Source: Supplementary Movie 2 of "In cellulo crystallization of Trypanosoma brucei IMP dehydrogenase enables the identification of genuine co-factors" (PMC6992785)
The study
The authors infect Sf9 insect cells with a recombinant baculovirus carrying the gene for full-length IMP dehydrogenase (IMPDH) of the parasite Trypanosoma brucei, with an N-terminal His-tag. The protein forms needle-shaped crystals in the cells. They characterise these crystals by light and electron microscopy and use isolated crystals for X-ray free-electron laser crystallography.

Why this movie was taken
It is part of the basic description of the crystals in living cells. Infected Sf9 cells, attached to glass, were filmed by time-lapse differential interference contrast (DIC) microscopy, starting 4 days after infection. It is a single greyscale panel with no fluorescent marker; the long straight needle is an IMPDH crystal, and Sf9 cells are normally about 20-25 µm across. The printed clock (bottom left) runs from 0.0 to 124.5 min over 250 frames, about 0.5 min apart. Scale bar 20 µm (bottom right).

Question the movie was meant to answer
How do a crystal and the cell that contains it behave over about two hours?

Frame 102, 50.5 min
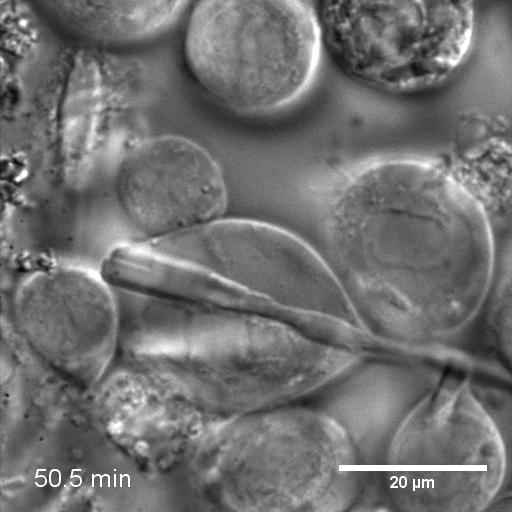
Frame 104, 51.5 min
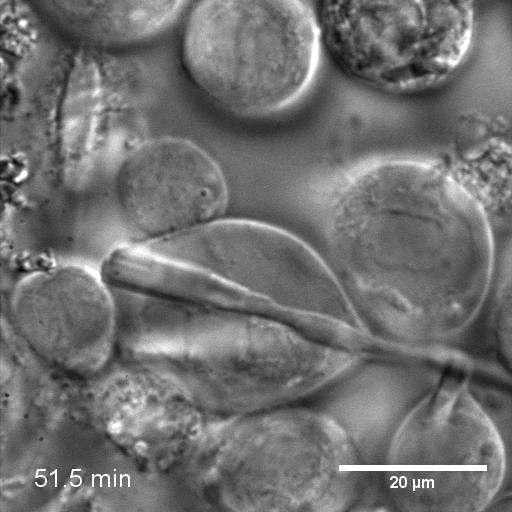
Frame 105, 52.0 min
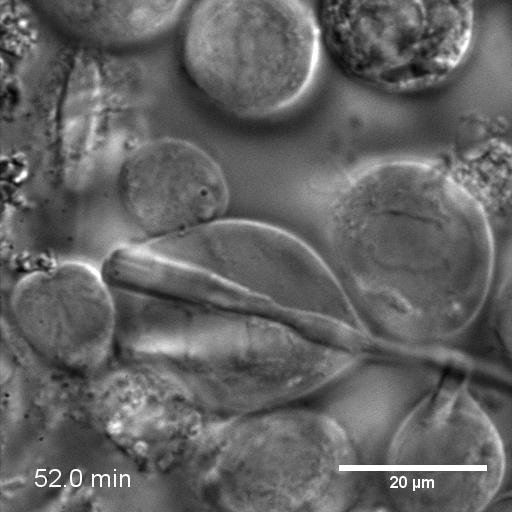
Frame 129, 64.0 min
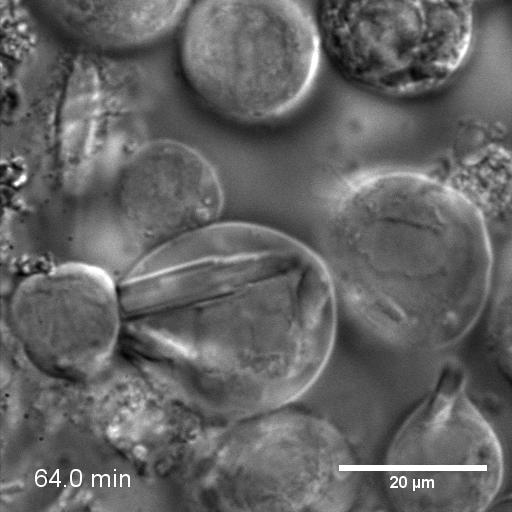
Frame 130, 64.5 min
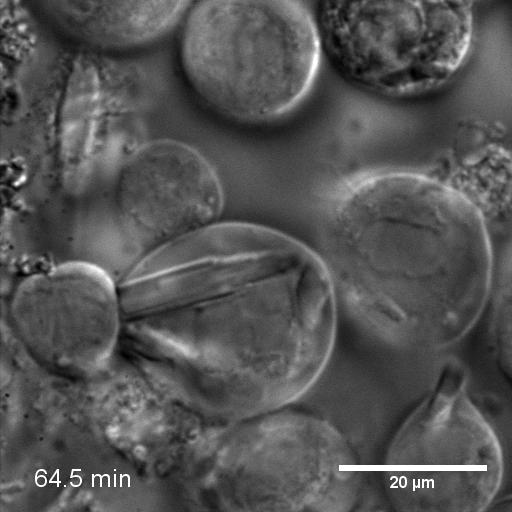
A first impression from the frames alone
The needle gives way at a pre-existing waist inside the cell, not where it leaves the cell. Between 55.5 and 56.0 min the straight needle becomes a ~25 µm piece and a second piece at a steep angle. From about 42 min the needle already tapers with a stepped edge toward a waist at a distance matching the later long piece. A load on a uniform rod should break it where the cell grips it or where bending is greatest. Inference: failure occurred at a built-in flaw, such as a lattice defect, a step between lamellae, or a junction of two crystals that only looked like one. This would mean that defects formed during growth set the maximum crystal size.

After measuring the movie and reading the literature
Protein needle snaps at an existing narrow waist
One protein crystal inside an insect cell broke at a narrow waist that had been visible for about 50 minutes, and the authors had already marked that place as a region of apparent degradation where the crystal breaks.

What cannot be decided comes first. The movie opens with the waist already formed, so its origin is untested, and one break cannot show that flaws set crystal size.

What is seen concerns one needle. Protein crystals of parasite IMPDH grow longer than the insect cell that holds them and stretch it into a spindle. This one, about 60 µm by the movie's bar, snaps between frames 112 and 113, and the cell rounds up. In strips aligned on the blunt end, the narrowest place inside the cell stays 22-24 µm away in 15 of 15 frames from 40 to 112. Just before the break it is about 1.6 µm wide, against 4.7 µm for the shaft and 3.3 µm beyond. The long fragment is about 25 µm with a narrow broken end. The waist is visible much earlier than the first reader said. It belongs to the crystal: the cell outline slides about 7 µm along the needle while the waist stays. Failure at a pre-existing thin section is therefore the best reading, at about 80%.

Three results go against a simple version. A second narrow place, near the point where the needle leaves the cell, measured 1.4-2.0 µm in frames 12-24, as thin as or thinner than the waist that broke; it is confused by the cell outline and lost to focus later. I therefore no longer say that the needle broke at its thinnest point. The break is at 0.4 of the length, where a squeezed rod also bends strongly. And the waist narrows by about 25% over the movie against about 6% for the shaft, which suits progressive loss of material better than a fixed growth flaw, although rolling of a flat waist could do the same.

The source paper already has the finding. Supplementary Fig. 1a is this sequence, with black arrowheads at both narrow places, and says crystals break 'at a region of apparent degradation'. The second fragment, about 18 µm, matches the spacing of the two marks, so the needle may have broken at both; its tip is not accounted for. EM in Supplementary Fig. 1c and Fig. 2 shows fuzzy or frayed crystals, but not this one. Movies 2 and 3 appear swapped, and the figure's 41 µm label disagrees with the movie bar, so age and absolute lengths are uncertain; ratios are not.

Of three other movies, one holds a second break, too coarse to show a waist, and two show no spontaneous break. The finding is real, already in print, and its novel part is untested.

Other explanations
Site of failure:
1. Mid-span buckling as sole cause, the waist being incidental: about 12%. For: the break is at about 0.40 of the length (25 of about 62 µm), near where a squeezed rod bends most, and the equally thin neck region did not visibly break first. Against: the break falls at the waist.
2. Grip at the neck or elsewhere: about 8%. Against: the neck is about 10 µm beyond the visible break. For a second break there: the second piece (18 µm) equals the spacing of the two regions the authors marked (about 25 and 43 µm, my reading of).
Origin of the waist, given that it exists (degradation about 55%, see best explanation):
3. Growth flaw, step or junction of two crystals: about 30%. For: stepped edges, and the needle widens again beyond the waist to 3.3-3.7 µm. Against: DIC shows no lattice fault; no EM of this needle.
4. Only a facet seen edge-on during rolling: about 10%. For: the crystal rolls (authors). Against: the waist is in every view measured, frames 12-32 and 40-112, and the break is there. Other: about 5%.

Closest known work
Nearest: PMC6992785 (source, opened): same crystal, same break, same place marked, with degradation as cause. What is left as new is only the widths, the fixed position and the alternative origin. PMC11961387 (opened at searched words): intracellular crystallisation protocol including this IMPDH; no breakage passage returned. PMC10894269 (opened at searched words): protein degradation as a limit on crystal size; no fracture at waists returned. PMC4711630, a lead from memory, was not in the open collection. PMC7534541, PMC8256716 and PMC4674680: search openings only.

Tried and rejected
Waist as an optical effect of the neck: rejected, the outline slides about 7 µm while the waist stays. Extrapolating the outline to the needle edge: failed (neighbouring outlines, residual sd 1.9-6.3 µm), so only the row nearest the needle is used, from frame 20. 'Breaks at the thinnest point': withdrawn, because of the second narrow place. That place's position is itself unsteady, at the window edge in frames 4 and 8, then 41.0 to 42.7 µm. 'No erosion before the break' in my first version: withdrawn; the ratio is steady in frames 76-112 but the waist narrows over the whole movie. Frame-8 waist and frame-32 shaft values discounted: tracker on another edge. Splice at the break: rejected. Identity of the dark bundle at lower left after the break: cannot tell.

